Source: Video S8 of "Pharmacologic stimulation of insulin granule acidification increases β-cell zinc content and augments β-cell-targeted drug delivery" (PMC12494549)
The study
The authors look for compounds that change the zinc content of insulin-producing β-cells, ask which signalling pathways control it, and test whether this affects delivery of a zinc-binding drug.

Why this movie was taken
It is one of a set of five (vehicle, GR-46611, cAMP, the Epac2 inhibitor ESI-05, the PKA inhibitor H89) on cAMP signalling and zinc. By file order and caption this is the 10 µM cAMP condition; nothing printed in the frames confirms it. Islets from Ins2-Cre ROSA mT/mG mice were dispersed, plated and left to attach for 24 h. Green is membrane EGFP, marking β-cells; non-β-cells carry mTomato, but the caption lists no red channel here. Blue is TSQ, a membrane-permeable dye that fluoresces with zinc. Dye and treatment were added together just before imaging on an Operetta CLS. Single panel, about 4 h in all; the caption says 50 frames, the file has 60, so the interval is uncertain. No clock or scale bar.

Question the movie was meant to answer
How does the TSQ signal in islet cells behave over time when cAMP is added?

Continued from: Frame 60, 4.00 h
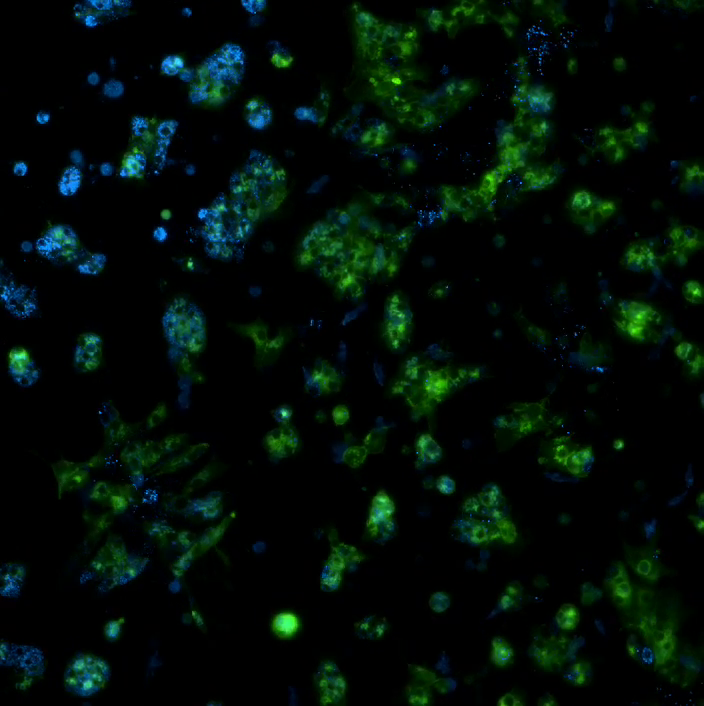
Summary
Β-cells concentrate zinc in insulin granules through ZnT8 and release it with insulin. TSQ reports dye-accessible zinc, so its signal combines cellular zinc with dye entry, loss and bleaching. From 0.00 to 0.47 h, β-cells and EGFP-poor cells brightened together, as expected of loading, and the rise continued more slowly to 0.95 h. Round EGFP-negative cells, probably dying cells or blood cells, settled from about 0.34 h and added signal unrelated to β-cells. TSQ then fell in a sequence across the field. β-cells around the long cluster peaked at about 0.9 h and had lost a fifth by 1.29 h and nearly 80% by 2.64 h. Clusters on the far side peaked at about 1.9 h and kept about 78% at 4.00 h. Settled cells faded in step with nearby β-cells. Diffuse signal fell most, while puncta lasted longer and in one EGFP-poor group grew brighter. Most β-cells stayed attached with EGFP-outlined membranes, so widespread death is unlikely. One β-cell retracted a broad sheet into a spindle between about 2.85 and 4.00 h.

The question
With cAMP added, TSQ in islet cells rises, peaks and declines: compare 0.00 and 0.47 h (rise), 1.29 h (loss begun on one side, gain on the other), then 2.64 and 4.00 h (decline). Whole-field signal peaks at about 1.1 h and ends near 36% of that peak. In the vehicle movie of the same set it rises throughout and ends at its maximum, as it does with GR-46611 and, nearly everywhere, with H89. The decline is therefore not a routine result of loading and bleaching, and it is associated with this condition. The movie answers partly. The Epac2 inhibitor ESI-05 gives a similar decline, which a simple model of added cAMP acting through Epac2 would not predict, and EGFP-negative cells fade too, so insulin-granule release cannot be the whole cause. Each condition is one field here, so a difference between wells is not excluded, and poor cAMP entry limits any intracellular reading. Replicate wells, measured per attached cell with settled cells excluded, are needed.

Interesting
First, zinc signal in puncta outlasts diffuse signal, and in an EGFP-poor group beside the long cluster puncta become about three times brighter between 2.10 and 3.73 h as the haze disappears. This could mean separate vesicular and protein-bound pools, with lysosomes as well as granules. I am fairly sure of the pattern, not the compartments; insulin and LAMP1 co-labelling plus TPEN chelation would test them.

Second, TSQ loss sweeps across the field over one to two hours, regardless of cell type. A gradient of dye, temperature or pH, or a signal passing between cells, could cause it. The pattern is convincing, its cause unknown. A fixed illumination pattern is unlikely because the vehicle movie lacks it. Rotating the plate, refreshing the dye and repeating with a second zinc sensor would help.

Third, slender, faintly labelled EGFP-poor cells become noticeable between 1.29 and 4.00 h, mostly on the fading side, while several puncta-rich groups there disperse into scattered spots. Motile macrophages or fibroblasts, perhaps including settled cells that spread, could explain the former, and migration or fragmentation the latter. I am moderately sure of the change, but not of the identity. mTomato, F4/80, PDGFRα and a viability dye, with continuous tracking, could resolve it.

